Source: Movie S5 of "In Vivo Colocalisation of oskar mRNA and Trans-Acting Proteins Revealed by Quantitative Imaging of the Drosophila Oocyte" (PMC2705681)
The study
The authors inject fluorescent probes into living Drosophila egg chambers to follow native oskar mRNA, which is made in the nurse cells and passes through ring canals into the oocyte. They test how proteins such as Staufen take part in its transport.

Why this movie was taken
To film the mRNA and Staufen together in a live stage 7 to 10 egg chamber. The flies carry Staufen-GFP in place of functional endogenous Staufen. Red: oskar mRNA, marked by Cy5 molecular beacons that fluoresce on binding it. Green: Staufen-GFP. The opening layout has red alone (top left), green alone (top right) and the merge (bottom centre), with title text; a zoomed merged view is also included. Spinning-disk confocal z-projections of 12 slices, 1.2 µm apart, over 90 min. The corresponding paper figure has posterior to the right. It is unsure how the 90 min maps onto the edited sections; no scale is given for the movie.

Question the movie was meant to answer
How are the oskar mRNA and Staufen signals distributed relative to each other, and where and when, if at all, do they coincide?

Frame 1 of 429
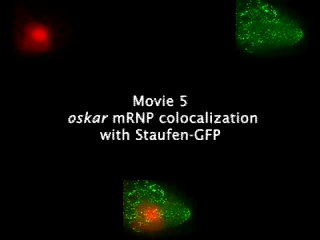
A Drosophila egg chamber is a cyst of nurse cells joined to one oocyte through ring canals and wrapped in follicle cells. Nurse cells transcribe oskar and export it as RNA-protein particles. From other work, dynein carries these into the oocyte, then kinesin-1 moves them along a weakly polarised microtubule network to the posterior pole, where Oskar protein assembles the germ plasm. Staufen, a double-stranded-RNA-binding protein, is needed for that last step and for oskar translation. Work done after this study places its recruitment to oskar after delivery into the oocyte, where it switches the particle from dynein to kinesin-1 (PMC10202831); this double labelling tests where the two meet.

At this point the two partners are largely apart. Staufen-GFP is already widespread, as puncta in the cytoplasm, some arranged in arcs that probably outline nurse cell nuclei, and as an enrichment at the tapered tip, which I take to be the oocyte's posterior pole. The beacon signal instead fills one region with a brighter core, probably a recently injected nurse cell with beacon concentrated in its nucleus or at the injection site. The tip shows almost none, so any oskar that arrived there earlier is not yet labelled. Staufen puncta overlie the beacon-filled region, but in a z-projection over diffuse signal, which includes unbound-probe background, that overlap does not show binding.

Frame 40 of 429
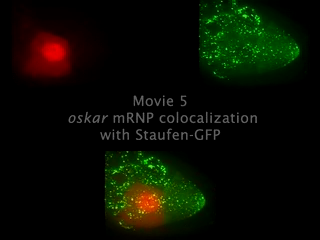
The egg chamber itself has not visibly changed: the same Staufen-GFP puncta keep their relative positions as the view enlarges, so this is probably one held time point and says nothing about transport speed.

The larger view does sharpen the anatomy. The beacon fills an angular domain with a distinct edge toward the oocyte, as expected for one nurse cell bounded by its membranes. Its rounded, well-defined core now favours the nucleus over an injection site. Injected oligonucleotides often accumulate in nuclei, so that brightness need not be oskar transcript. A much fainter beacon signal lies in a Staufen-poor gap in a neighbouring nurse cell, possibly its nucleus, hinting that a little probe has passed through a ring canal.

The oocyte still shows almost no beacon, while Staufen lines its posterior cortex. That Staufen was therefore in place before detectable labelled oskar arrived, probably bound to earlier, unlabelled mRNA.

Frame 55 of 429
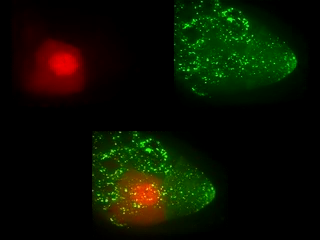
The two partners keep their separate distributions because this is still the same held time point: once the enlargement is allowed for, every Staufen punctum keeps its place and brightness. Beacon-labelled oskar therefore remains in the injected nurse cell, with no advance across its boundary into the oocyte, while Staufen still marks the oocyte's posterior cortex.

The larger view only sharpens detail. The beacon-rich core now looks mottled, with small dark spots. That fits a nurse cell nucleus from which chromatin or nucleoli partly exclude probe, and strengthens the nuclear reading. The more granular posterior cap and the more compact Staufen clusters come from the same enlargement and are not rearrangements.

Yellowish puncta in the merge are not good evidence of shared particles. The beacon alone is smooth in the cytoplasm, without matching puncta, and similar tints occur in nurse cells with almost no visible beacon. Bound oskar may be present, but too dim to resolve above the diffuse probe.

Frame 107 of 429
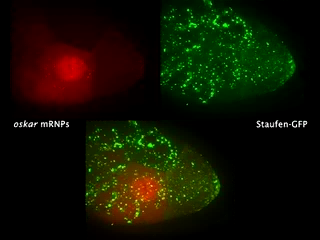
The injected nurse cell is now sharing probe with its sister cells, and beacon-labelled oskar is resolving into particles. The recording starts to advance about ten frames into this interval, and from its first steps beacon rises smoothly in the oocyte, roughly threefold by the end. The injected cell's nucleus dims by about 15% while its cytoplasm holds steady, so this is redistribution rather than just brighter display. The even fill suggests mostly unbound beacon diffusing through ring canals; the step that persists at the oocyte boundary fits narrow openings.

Discrete beacon puncta appear after the oocyte begins to glow, around the injected nucleus on both its oocyte side and its far side. These are probably oskar mRNPs that have bound enough beacon to stand out. A few faint specks at the oocyte's posterior edge may be the first labelled mRNA there, and they follow the Staufen cap better than a chance alignment would.

Staufen puncta fill the nucleus-oocyte gap and keep rearranging, but beacon puncta beside the nucleus match them no better than chance, so shared particles in the nurse cell gain no support.

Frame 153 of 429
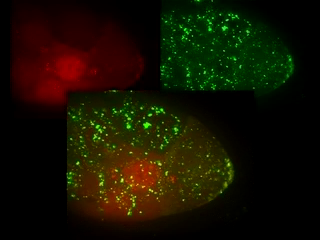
Labelled oskar is now reaching the posterior pole. The few doubtful specks of the last note have become a persistent row of beacon puncta along the oocyte's posterior cortex, lying over the Staufen cap that was already there, and the match between the two signals tightens steadily. Because Staufen barely changes relative to the rest of the oocyte while the mRNA signal builds up, newly labelled mRNPs are probably joining an existing anchored pool.

Upstream, oskar particles gather on both sides of the injected cell's nucleus. Late in the interval one cluster appears at the oocyte border and then lies just inside the oocyte, having shifted inward by about 6% of the oocyte's length. That is what cargo leaving a ring canal would do, although the canal itself is not marked. These clusters carry little Staufen-GFP, while nearby Staufen puncta lack a clear beacon counterpart, so the two are mostly separate in the nurse cell and coincide mainly at the pole. Weakly labelled mRNA could still be missed, and the posterior overlap shows shared location rather than binding.

The injected nucleus keeps dimming as beacon spreads or bleaches.

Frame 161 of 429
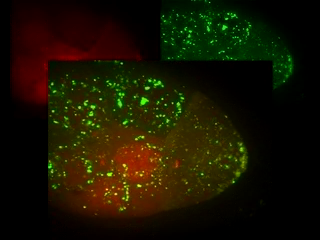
The egg chamber is keeping most of its oskar and Staufen arrangement while individual Staufen particles turn over around it. In the nurse cells, small Staufen-GFP puncta shift and regroup from one time point to the next, and several gather into a short string that extends the standing file of puncta below the injected nucleus toward it. That file and the large cluster near the neighbouring nucleus persist, so mobile particles probably coexist with larger, anchored or slow assemblies.

The beacon cluster just inside the oocyte border becomes compact and bar-like and still carries little Staufen. Over these two or three time points it edges only slightly farther from the border, by about 3% of the oocyte's length, but that continues its earlier inward shift. It is therefore more likely a slow-moving oskar assembly than something fixed at the border. In another movie of this study, oskar masses gather at and reshape through a marked ring canal next to a nurse cell nucleus, which fits this position, though no canal is labelled here and aggregated probe remains possible.

At the posterior cortex, the two signals still coincide in a granular cap, consistent with stable anchoring rather than brief visits.

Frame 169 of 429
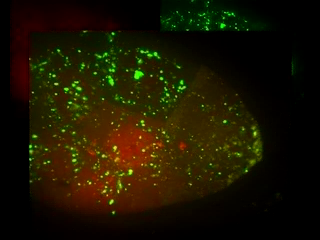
The oskar assembly inside the oocyte border moves on toward the posterior. Within two or three time points it shifts by about 7% of the oocyte's length, away from both the border and the injected nucleus, and now lies some 15% of that length from where it first appeared. It becomes rounder and still shows little Staufen. The movement is slow, roughly a twentieth of the oocyte in a few time points, so it fits drift, stirring or short unsteady runs better than a sustained motor run. A second beacon patch has sharpened behind it, between the injected nucleus and the border. A succession of oskar masses at one stretch of border favours a ring canal there, although neither patch is seen inside one.

Staufen particles keep regrouping in the nurse cells while the larger assemblies stay put. Beside the neighbouring nucleus, one compact pair gives way abruptly to a short curved row along what is probably the nuclear rim. The string that had reached toward the injected nucleus breaks into separated puncta, although the file below it remains. The two largest Staufen-GFP clusters nearby hold their places, which argues against drift of the whole egg chamber.

At the posterior cortex the mixed signal persists, with the two partners in nearly the same balance.

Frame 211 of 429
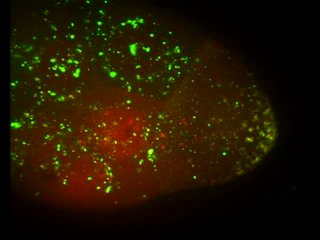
The oocyte's posterior pole is where labelled oskar and Staufen now coincide most clearly. The thin cap has resolved into coarse granules several deep, reaching inward from the cortex, and most carry both signals. The pool is probably growing as mRNPs arrive and cluster, but a tilt of the egg chamber, showing more of the curved cortex face-on, or autofluorescent yolk could add to the effect.

The oskar assembly inside the oocyte stops advancing early in the interval and then holds its place. It shrinks and wavers in brightness but is still a compact spot at the end, so it has neither dispersed nor gone on to the pole. The second patch, on the nurse cell side of the border, keeps its position throughout. One mass waiting at the border and another parked just inside fit oskar collecting around a ring canal, as other movies of this study show at a marked canal; both still lack matching Staufen, and aggregated probe remains possible.

In the nurse cells, the largest Staufen cluster persists beside a new small satellite. The file of puncta below the injected nucleus thickens and then thins without disappearing, so it is another long-lived arrangement whose members turn over. Most Staufen there still lacks an obvious oskar partner.

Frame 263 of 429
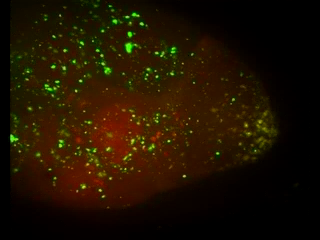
The two partners stay separate upstream and coincide at the oocyte's posterior pole. There, the mixed oskar-Staufen granules thin out along the cortical flanks and form a tighter wedge at the tip. mRNPs could be concentrating there, but the oocyte's outline also shifts on one side, so a tilt or change in shape may be bringing different cortex into the projection. No granules can be followed moving from flank to tip.

Two compact oskar patches persist through the whole interval, one on the side of the injected nucleus away from the oocyte and one between that nucleus and the oocyte border. The patch inside the oocyte slips back a little toward the border and fades around the middle of the interval; later, several fainter patches appear close to where it was, while the border patch brightens and briefly splits. oskar mRNPs therefore seem to gather repeatedly around one stretch of border, as expected near a ring canal, although aggregated probe remains possible. All these sites still carry little Staufen-GFP.

Staufen arcs in the neighbouring nurse cells keep breaking up and regrouping around the persistent largest cluster. A bright Staufen assembly over the injected nucleus appears for several time points, then fades, probably passing above or below it.

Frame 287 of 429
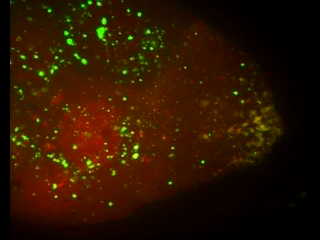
The posterior pole is holding its oskar-Staufen pool while Staufen upstream keeps reorganising. The mixed granules stay packed at the oocyte's tip but also line the lateral cortex again, so the tighter wedge I described was probably a changing view rather than mRNPs concentrating. Granules just inside the cap carry relatively more oskar beacon than those at the tip, but the balance over the cap as a whole does not move toward oskar. The pool therefore shows no sign of further mRNA arrival or labelling here, and the inner granules may simply hold more mRNA per Staufen.

In the neighbouring nurse cell, a compact Staufen cluster stretches into a short chain that then persists, while a bright group on the oocyte side breaks into a cloud of smaller puncta. The largest cluster hardly changes, so assemblies in the same cytoplasm differ greatly in stability. A Staufen arc along the injected nucleus forms and fragments.

A further oskar patch sharpens beside that nucleus without obvious Staufen, supporting separate upstream pools, though aggregated probe remains possible.

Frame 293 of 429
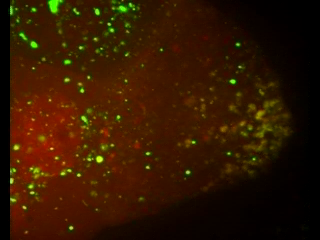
The posterior pole keeps its shared oskar-Staufen pool, though not every Staufen particle in the oocyte matches it. The mixed granules still form a deep cap, but more loosely arranged, with several oskar-rich ones sitting inward of the cortex. These could be arriving mRNPs or part of a tilted cap, because none can be followed moving outward. Allowing for the growing enlargement, two compact Staufen-rich puncta persist near the lateral cortex, and a few others become conspicuous among or just inside the mixed granules. They show little beacon, so their mRNA may be absent, unlabelled or too dim, or they may lie outside the oocyte in projection.

In the nurse cells, two neighbouring Staufen puncta on the oocyte side of the injected nucleus give way abruptly to one bright particle, suggesting merger or movement through depth. The neighbouring cell's Staufen cloud regroups into larger puncta, while its largest cluster and short chain hold together. Beacon patches beside the injected nucleus persist, still largely without Staufen.

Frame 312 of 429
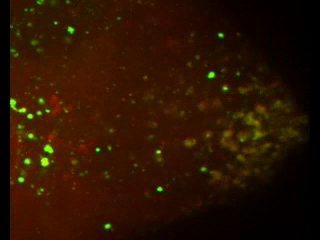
At the posterior pole, the oocyte keeps its shared oskar-Staufen pool in a deep cap of clumped granules. Once the enlargement is allowed for, the cap keeps its depth and the balance of its two signals, so its larger appearance is not accumulation behind the cortex. Only at the last time point does the oocyte's tip begin to sharpen and extend slightly beyond the granules, which a shape change or tilt could produce. Several inward granules are oskar-rich, some beside Staufen-rich ones; this could reflect different mRNA-to-protein ratios, or motion if the channels were recorded in turn.

On the oocyte side of the injected nucleus, the large Staufen particle persists throughout, so it is a lasting assembly. A second large one appears, and the two draw close without visibly fusing. Beacon patches beside them strengthen, rearrange within a few time points and then fade, still without matching Staufen. The two signals therefore share a neighbourhood here but not evident particles. The Staufen-rich puncta near the oocyte's lateral cortex persist with little beacon, pointing to stable assemblies apart from the posterior pool.

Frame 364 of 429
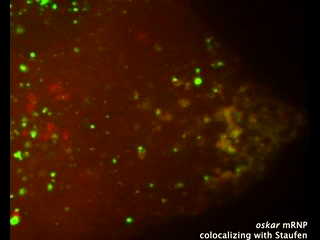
The oocyte's shared oskar-Staufen pool is becoming uneven. Granules at the extreme tip grow dim and diffuse, while those at the cap's inner face merge into compact, oskar-richer clumps, and more mixed granules lie loose in the cytoplasm ahead of them. mRNPs may be gathering behind the cortex, but focus or tilt could dim the tip, and none can be followed joining the pool.

One Staufen punctum in this cytoplasm keeps an oskar-bearing granule beside it for most of the interval, moving largely with the general drift. That favours real association over chance overlap and suits the authors' caption of colocalising mRNPs. The bright Staufen-rich punctum near the lateral cortex still lacks obvious oskar, so colocalisation is not universal.

Beside the injected nucleus, the two large Staufen particles draw apart rather than fuse. One large particle later moves steadily away, while others there give way to smaller puncta. oskar patches multiply and shift among them with only passing overlap, so stable partnership still appears mainly in the oocyte.

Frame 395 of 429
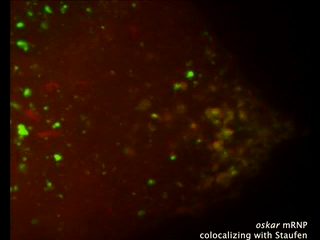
The egg chamber keeps its division of labour: oskar and Staufen share the oocyte's posterior pool but remain mostly separate in the nurse cell. At the cap's inner face, mixed granules loosen into several clumps without any seen arriving or leaving. Near the lateral cortex, a Staufen punctum and oskar-rich granules stay side by side. The brighter Staufen-rich punctum next to them first draws nearer and then, at the last time point, shifts aside without taking a granule along, which favours a real association for the dimmer punctum. In the cytoplasm farther inward, another Staufen punctum disappears and leaves a faint oskar-bearing granule, so partnerships may be reversible, or Staufen may have bleached or moved out of depth.

Beside the injected nucleus, large Staufen particles crowd together, scatter, and give way to a different compact cluster. A nearby oskar patch narrows into a bar with no matching Staufen, probably shaped by local flow or a membrane.

The last several frames repeat one time point while the picture fades, so their stillness and dimming are not biological.

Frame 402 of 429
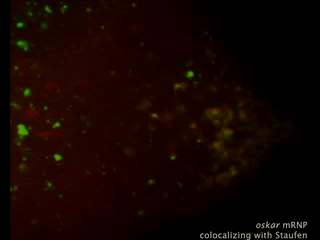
The egg chamber shows no new behaviour here: every Staufen particle and oskar granule keeps its place while cytoplasm, particles and caption dim together, so this is the same held time point fading out. The loss of the faintest granules at the oocyte's tip is not release of mRNA or Staufen from the cortex, and nothing can be read about transport or turnover.

The held view therefore stands as the last state recorded. The posterior cap still carries both signals in most of its clumps, and the Staufen punctum with its oskar-bearing neighbour near the lateral cortex still sits beside a brighter Staufen particle with no evident oskar. The large Staufen assemblies and the oskar patches near the injected nucleus remain separate. Shared location is thus clearest in the oocyte, though overlap in a projection cannot show binding.

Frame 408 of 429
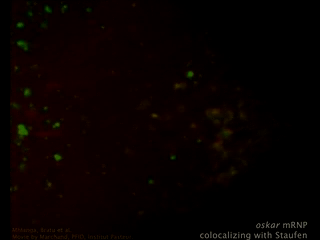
The egg chamber shows no further activity: Staufen particles and oskar granules all keep their places while the same held time point fades toward black. The posterior cap seems to shrink to its inner clumps, and the oocyte's tip and flanks disappear, but only because their granules were already dim. The oocyte is not releasing mRNA or Staufen from the cortex.

The large Staufen assemblies beside the injected nucleus and the Staufen-rich punctum near the lateral cortex outlast nearly everything else, which shows only that they hold the most concentrated Staufen-GFP. The paired punctum beside the latter loses its distinct Staufen part and now looks more evenly mixed. That is a loss of weak signal in the fade, not a change in the mRNP, so the balance of mRNA to protein should no longer be read from this view.

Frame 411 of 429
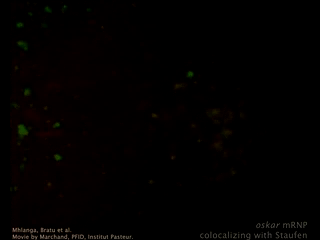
The egg chamber does nothing new here: the Staufen particles and oskar granules hold their positions while the same stored time point fades almost to black.

In the oocyte, two small puncta on the flank away from the brightest Staufen particle looked Staufen-rich in the previous view and now look mixed or even oskar-rich. They have not moved, and the nearly black, compressed picture no longer preserves the balance of the two signals, so this is not mRNA joining Staufen. It reinforces my caution about reading mRNA-to-protein ratios during the fade.

What survives matches the last real state. Diffuse beacon still fills the nurse cell side more than the oocyte, probably unbound probe left near its source. Beside the injected nucleus, the bar-like oskar patch lies between large Staufen assemblies without matching them, while mixed granules remain in the oocyte's posterior cap.

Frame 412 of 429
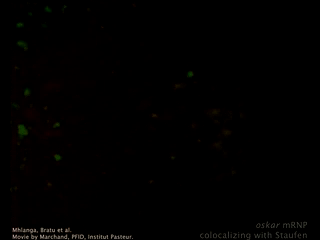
The egg chamber shows no new activity: every Staufen particle and oskar granule keeps its place as the same held time point sinks further into black. In the injected nurse cell, the diffuse beacon background largely drops out and the bar-like oskar patch looks shorter. The weakest signal is being lost first, so neither change means that probe has cleared or that the patch has broken up.

One small oocyte punctum that looked oskar-rich a moment ago now looks Staufen-rich, while a Staufen-rich one beside the injected nucleus now looks mixed. Opposite shifts in stationary particles within a single step cannot be binding or exchange, which confirms that mRNA-to-protein ratios are unreadable here. The large Staufen assemblies still sit apart from the nearby oskar patches, and mixed clumps persist in the posterior cap, as in the last real state.

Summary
Nurse cells supply oskar mRNA to the oocyte through ring canals. From other work, motors then carry it to the posterior pole, where Staufen supports its localisation and translation. Times are frame numbers; the recording runs from about frame 66 to 385 in just under 100 time points, so roughly a minute each if all 90 min are shown.

Until frame 65 one time point is held: beacon filled one nurse cell, while Staufen-GFP was already in nurse cell puncta and at the oocyte's posterior cortex. By frame 107, faint beacon had spread into the oocyte and sister cells, probably mostly unbound, and discrete oskar particles appeared. By frame 153, oskar puncta lined the posterior cortex over the existing Staufen cap. An oskar patch appeared at the oocyte border near frame 141, moved inward by about a sixth of the oocyte's length by 172, then stopped and faded by about 230; others gathered behind it. From frame 211, the thin cap was a deeper granular pool carrying both signals. Between frames 312 and 395 both signals declined near the extreme tip, gathered at the pool's inner face and then loosened into clumps, and some Staufen-oskar pairs lasted several time points. Nurse cell Staufen puncta regrouped around a few stable assemblies. No particle was followed from nurse cell to pole. The end is a fading held image.

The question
The movie answers this partly. Upstream, Staufen assemblies and beacon patches around the injected nucleus share a neighbourhood but mostly not particles; where the two signals are shown separately, their match there is no better than chance. At the oocyte's posterior they match better than chance by about frames 95 to 107 and more tightly by 141, and they share most granules from 211 to 395. Frames 364 and 395 add paired puncta in the oocyte that largely stay together, which favours real association. Some Staufen puncta there still lack visible oskar. Coincidence mainly inside the oocyte agrees with later work placing Staufen recruitment after delivery (PMC10202831). Projection, diffuse probe, possible yolk autofluorescence and unlabelled mRNA prevent any conclusion about binding, or about where Staufen first joins oskar.

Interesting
1. Large Staufen assemblies in nurse cells persist with little beacon. They may hold other RNAs, unlabelled oskar or surplus Staufen-GFP. I am fairly sure of the pattern, unsure of its cause. Single-molecule FISH for oskar, and Staufen-GFP imaging in oskar RNA-null ovaries, would separate these.

2. oskar patches without matching Staufen recur on both sides of the injected nucleus, and one patch shifts from the oocyte border into the oocyte. Other movies of this study show similar oskar masses reshaping through a marked ring canal, with only passing Staufen contacts. Confidence that these are mRNPs near a ring canal is moderate; aggregated probe is the alternative. Non-targeting beacons, oskar-null chambers and a ring canal marker would test it.

3. The posterior pool deepens from a cortical line, and after frame 312 it shifts inward as the tip empties of both signals. mRNPs may detach from the cortex, but tilt, focus and the tip's changing shape compete. Bleaching alone would not move both signals inward. Confidence in a biological shift is low. Single-plane imaging with a membrane marker, unlabelled controls for yolk, and photoconverted Staufen to follow exchange would help.

